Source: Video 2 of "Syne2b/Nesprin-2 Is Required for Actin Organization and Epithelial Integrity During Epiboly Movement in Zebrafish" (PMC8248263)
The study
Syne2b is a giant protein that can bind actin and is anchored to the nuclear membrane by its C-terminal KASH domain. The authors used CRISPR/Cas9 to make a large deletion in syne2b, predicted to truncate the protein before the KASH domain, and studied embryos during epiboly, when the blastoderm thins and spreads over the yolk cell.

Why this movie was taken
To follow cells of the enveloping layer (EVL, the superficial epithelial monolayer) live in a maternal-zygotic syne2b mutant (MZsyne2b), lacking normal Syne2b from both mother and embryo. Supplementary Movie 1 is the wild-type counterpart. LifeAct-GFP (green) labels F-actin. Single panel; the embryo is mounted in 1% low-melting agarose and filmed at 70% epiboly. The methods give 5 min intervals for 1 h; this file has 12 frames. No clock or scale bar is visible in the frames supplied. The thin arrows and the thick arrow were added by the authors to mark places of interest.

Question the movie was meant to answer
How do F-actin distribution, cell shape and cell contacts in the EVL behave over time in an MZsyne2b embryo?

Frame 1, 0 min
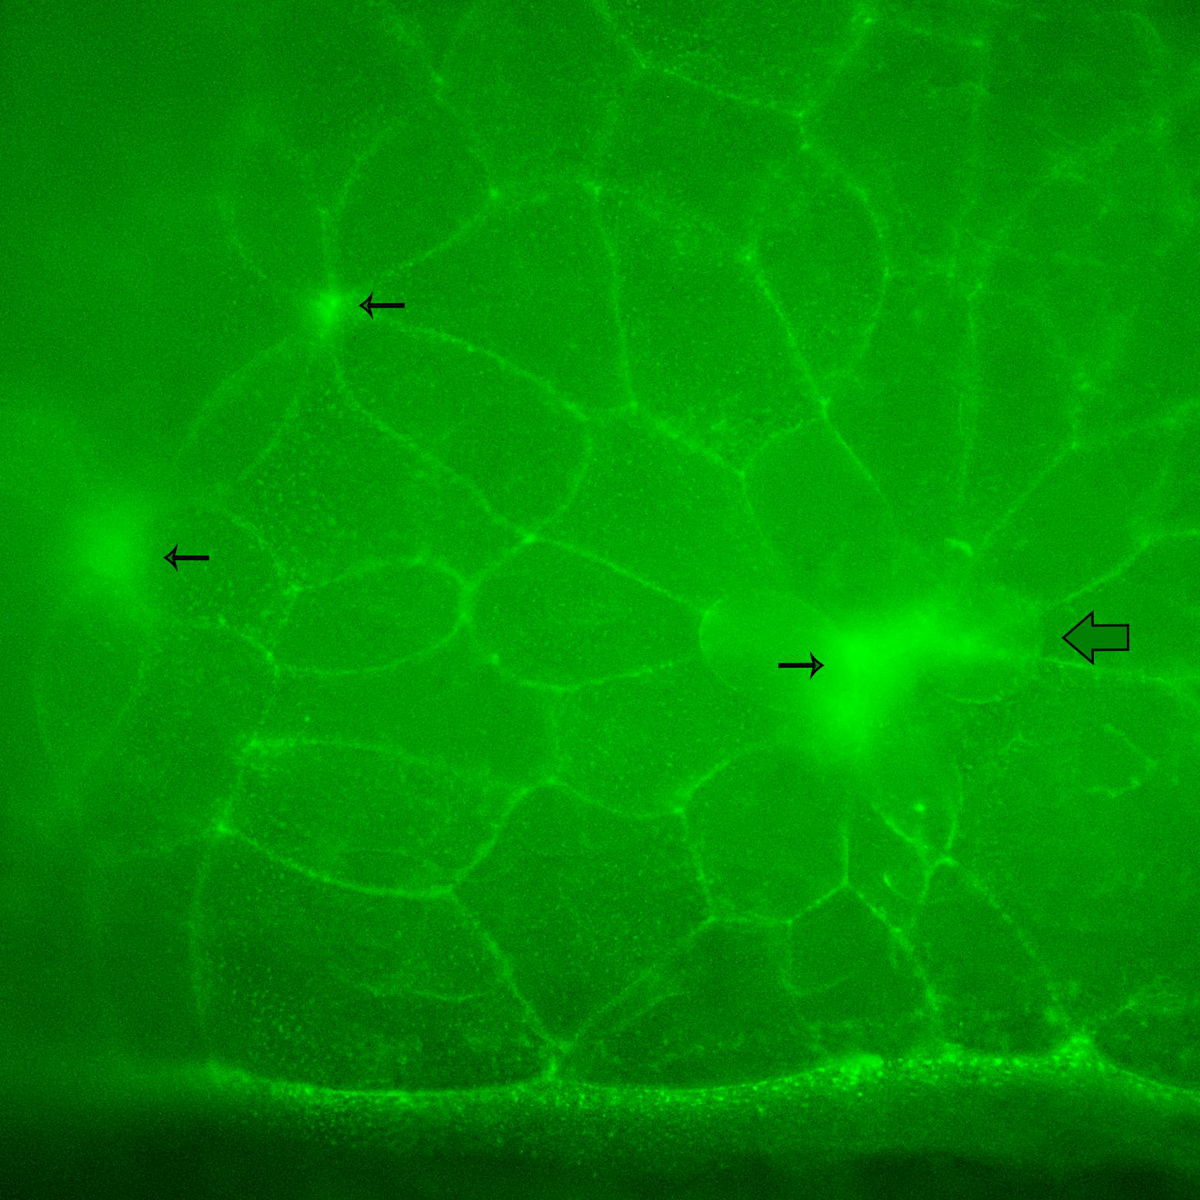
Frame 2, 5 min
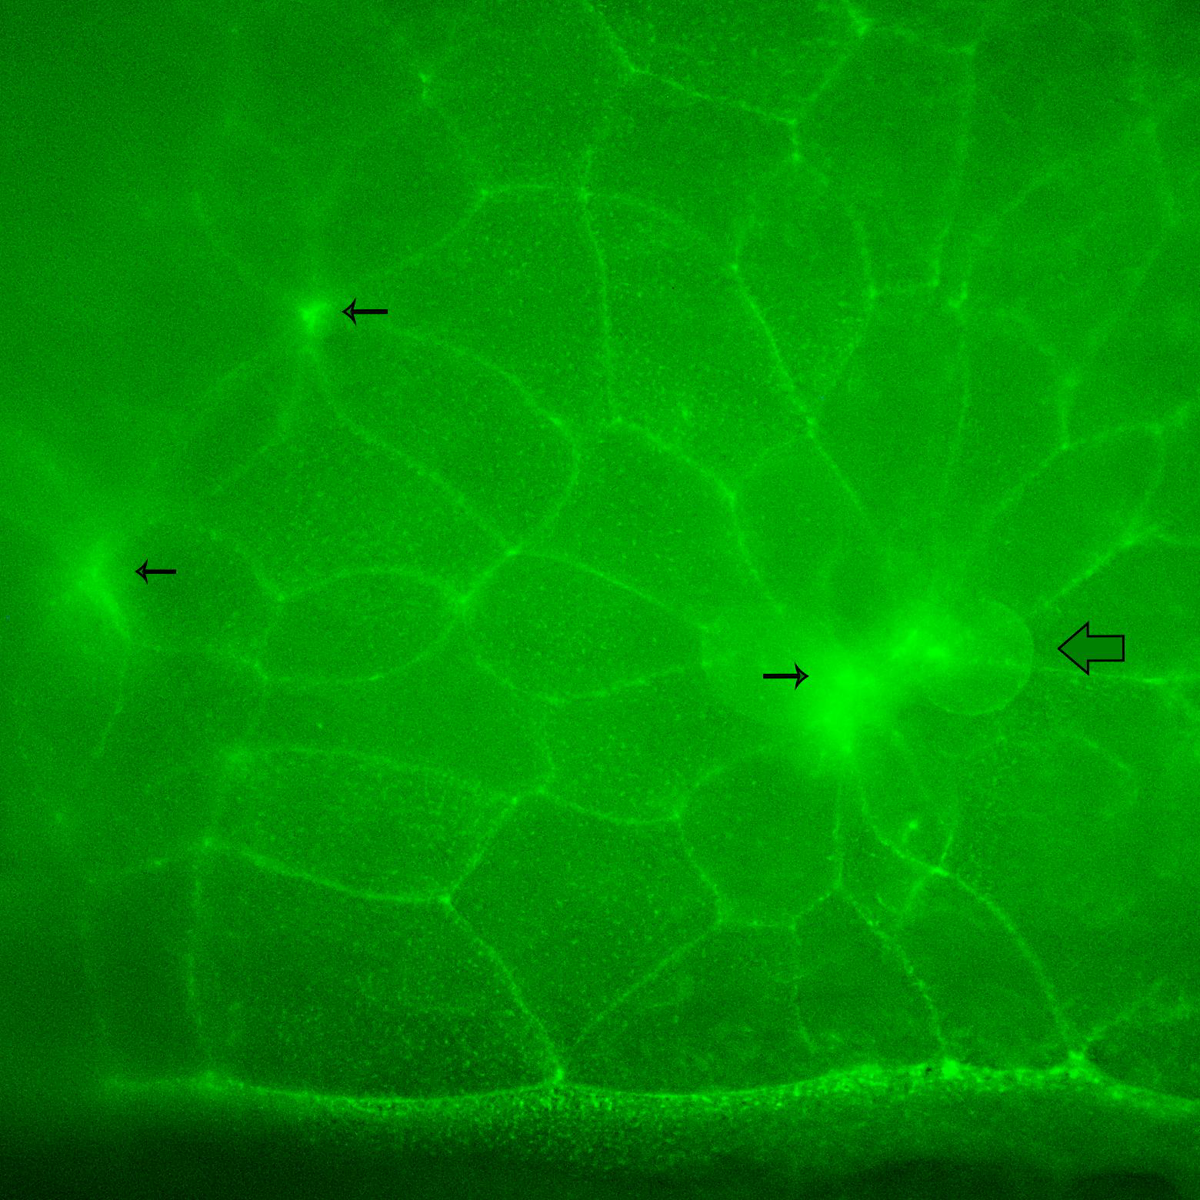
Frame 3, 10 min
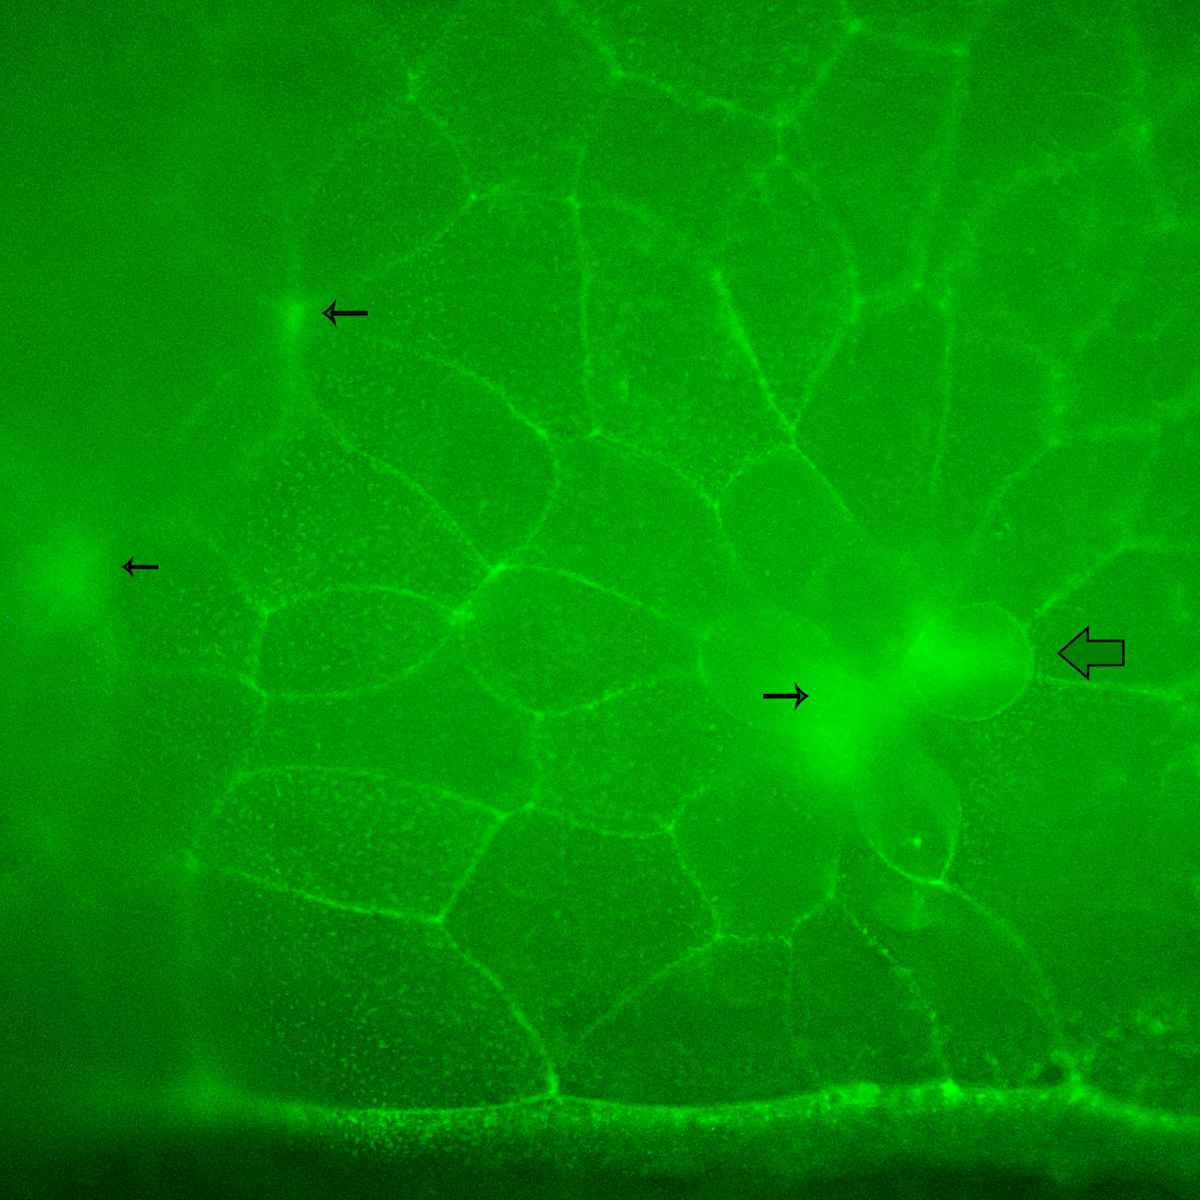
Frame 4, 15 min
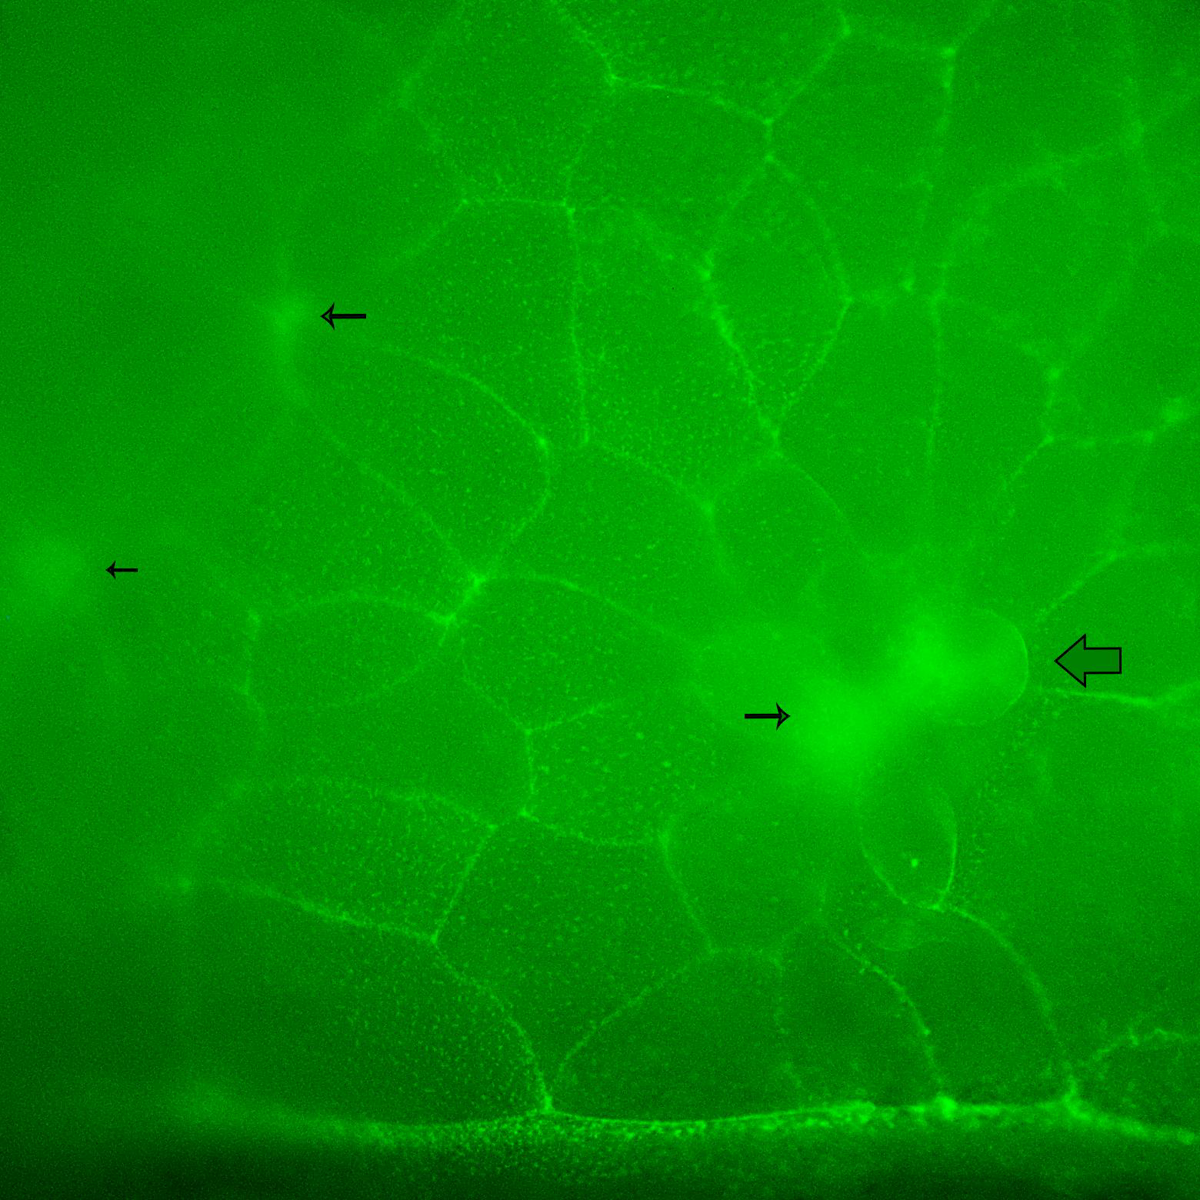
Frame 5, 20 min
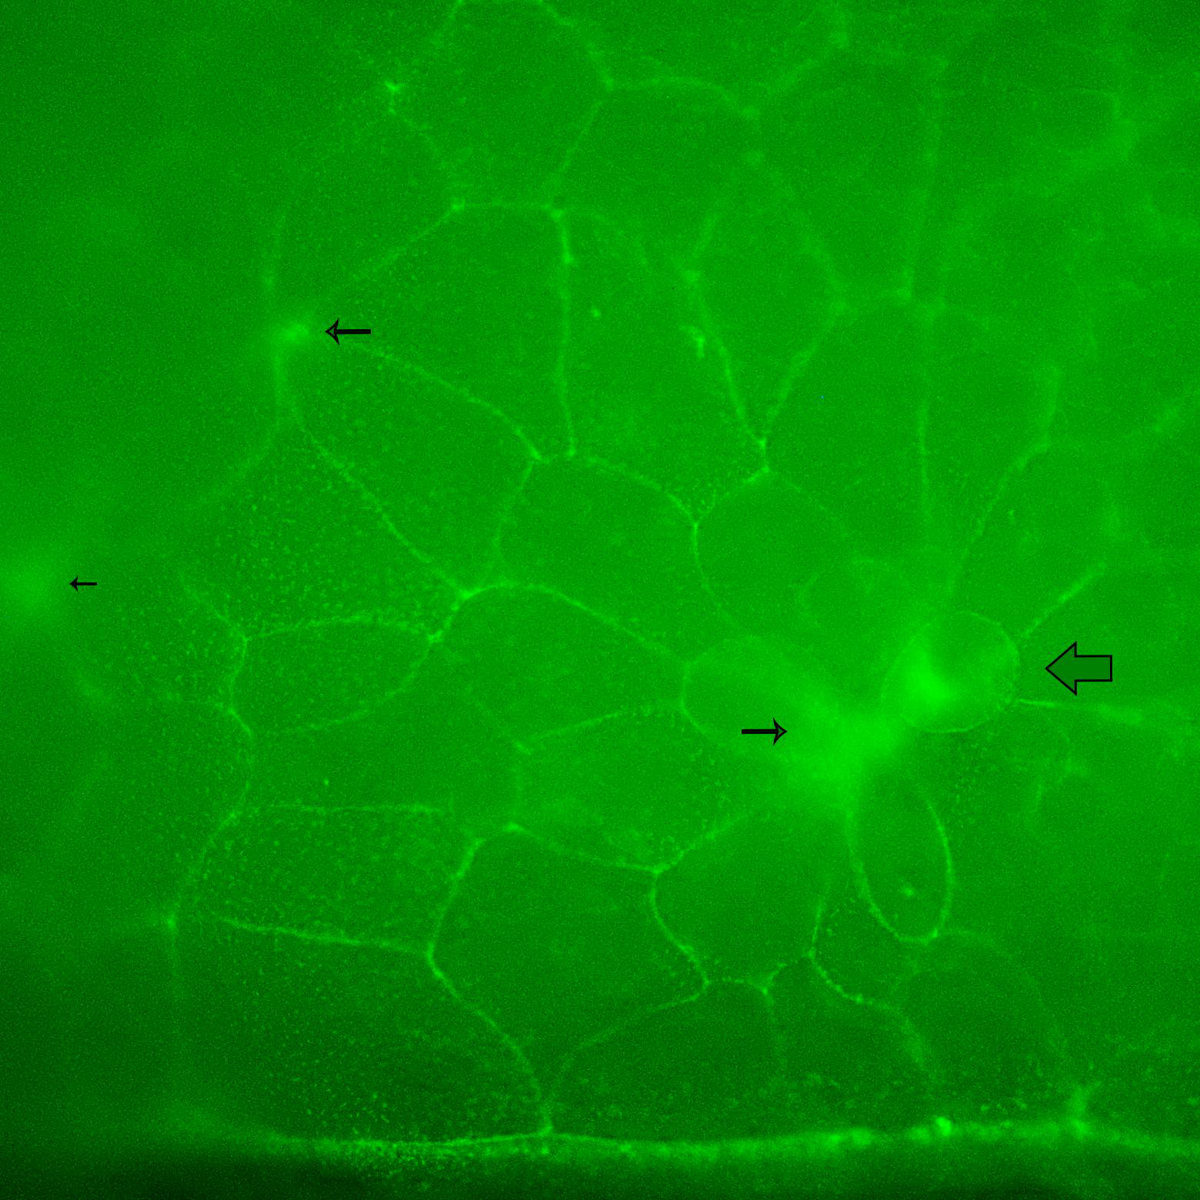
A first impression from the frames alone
A rounded body keeps its size for 55 min and stays tethered: a stalled detachment, stable dome or bleb, or underlying cell. Seen: the thin F-actin rim is already circular at 0 min, and its crest keeps nearly the same radius throughout. A junction seems to cross it at 5 and 55 min. The actin patch shifts from inside the profile to its vegetal side, and by 45-55 min the sides taper to that patch. The body neither collapses nor comes free. Inference: the patch lies among the junctions and the rounded body sits at another depth, held at a narrow base. A detaching cell would normally leave or shrink and a typical bleb would retract, so arrest in this state is unexpected. Its lag behind the patch may partly reflect its place in the sheet's strain gradient, since other features at that level also advance little.

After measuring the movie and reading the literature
Rounded cell stays anchored to an actin clump
In one zebrafish embryo lacking normal Syne2b, one round actin-rimmed body beside a large actin clump neither comes off nor collapses during a 55-minute film, but changes from a disc to a pear while keeping a broad contact with the clump.

The deciding test, a z-stack with membrane and nuclear labels, cannot be done on this film. What follows is one body in one MZsyne2b embryo.

The enveloping layer (EVL) is the thin outer epithelium that spreads over the yolk during epiboly. In these mutants its F-actin gathers into plaques where several cells meet. Beside the largest plaque sits a round, thinly rimmed body that the authors mark with a thick arrow.

The first reader's core point holds: the rim is present in 12 of 12 frames, and the body is neither shed nor retracted. Its traced area, in 7 frames, stays within 11,600-12,800 px2; the 9% rise is within tracing error. But its form is not kept. It goes from a disc (129 x 116 px) to a pear (157 x 106 px). Nor is there a narrow neck: the lower edge is a broad actin band, and only the left flank tapers.

Other parts weaken. The patch's apparent shift coincides with an almost fivefold gain in plaque sharpness, so focus or tilt contributes. The supposed lag is not distinguishable from tissue motion. Yet the body lengthens more than average tissue stretch predicts (31 px against 8-17 px). Local pulling through the patch, or focus revealing more of the base, would have to be added; neither was tested.

Is the body at another depth? The evidence is thin. A junction line inside the rim was tested in four frames and stands out in two. Only frame 2 is clean, because in frame 12 the line inside is stronger than the junction outside. The brighter interior may be plaque haze.

One neighbour, to the left, is also rounded at 10 min but becomes an ordinary elongated petal by 55 min. The single wild-type movie has no plaque and no such body, which is too little to assign a cause. The likeliest account, at about 50%, is a rounded cell or lobe of the plaque-centred rosette, still joined to the plaque. A slow detachment, a deep cell and a stable bleb all remain possible.

The source labels it 'cell detachment' and links plaques with lost cohesion; Fig. 4H and Supp. Fig. 8 show rosettes, but nothing viewed reports continued attachment. Outer-layer cells that round but fail to leave are known: vSrc-expressing EVL cells and myosinVb-deficient periderm. What remains new is one unrepeated example, useful mainly as a caution that detachment is not completed on film.

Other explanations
1. Authors' reading, cell detachment (caption), as a process still advancing. For: round rim, actin at its base, elongation beyond tissue strain. Against: contact stays broad and no separation in 12 of 12 frames. Cannot be excluded, because the film ends with it attached. About 20%.
2. Underlying deep cell or other body. For: small (about 12,000 px2 against 16,000-31,000 in three rough EVL outlines), overlaps a junction in frame 2. Against: flanks run into the patch and the base stays on it; deep cells normally move relative to the EVL (established knowledge). About 18%.
3. Stable bleb or membrane dome of a neighbour. For: smooth rim, possible overlap. Against: constant area for 55 min, whereas ordinary blebs retract within minutes (established knowledge). About 10%.
4. Focus artefact only. For: plaque sharpness changes almost fivefold and may account for part of the patch shift and the newly visible base. Against: the rim persists whether the plaque is blurred or sharp. About 2%.

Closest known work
PMC8248263 (opened; source): nearest for the object itself, labelled 'cell detachment'. Left as new: only that this one body keeps its area and a broad contact for 55 min.
PMC6224566 (opened passages): nearest for the behaviour. vSrc-expressing EVL cells round up; 'failed extrusions' round and return to the monolayer within 4 h, more often with dominant-negative Anillin. Same tissue; different cause, and return was not seen here.
PMC8496789 (opened passages): myosinVb-deficient periderm cells round, project out of plane, and are retained and reintegrated. Similar outcome, later stage, no plaque.
PMC8034978 (opened passages): MZrab25b EVL, basal extrusion and marginal rosettes lasting up to 2 h; no plaque-anchored rounded cell in passages read.
PMC2700972 (opened passages): MZepcam EVL cells round up, pile and shed at about 16 hpf.
PMC8699034 (opened passages): Lurap1 and cohesion in epiboly; nothing matching in passages read.

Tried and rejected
1. Automatic rim trace: mis-tracks frames 5-6 and omits the tapered base; area taken from hand traces, checked by snapping to the rim.
2. Template tracks of named points: some jumped features; replaced by a scored grid and robust fit.
3. Junction crossing throughout: not supported; 2 of 4 tested frames, only frame 2 clean.
4. Narrow base: rejected by eye.
5. Lag behind tissue: not distinguishable from tissue motion.
6. My own first account, purely passive stretching: rejected, since base-crest separation exceeds prediction (+31 against 8-17 px).
7. Area growth of 9%: not claimed, within tracing error.
8. Physical size: not given, no scale bar.

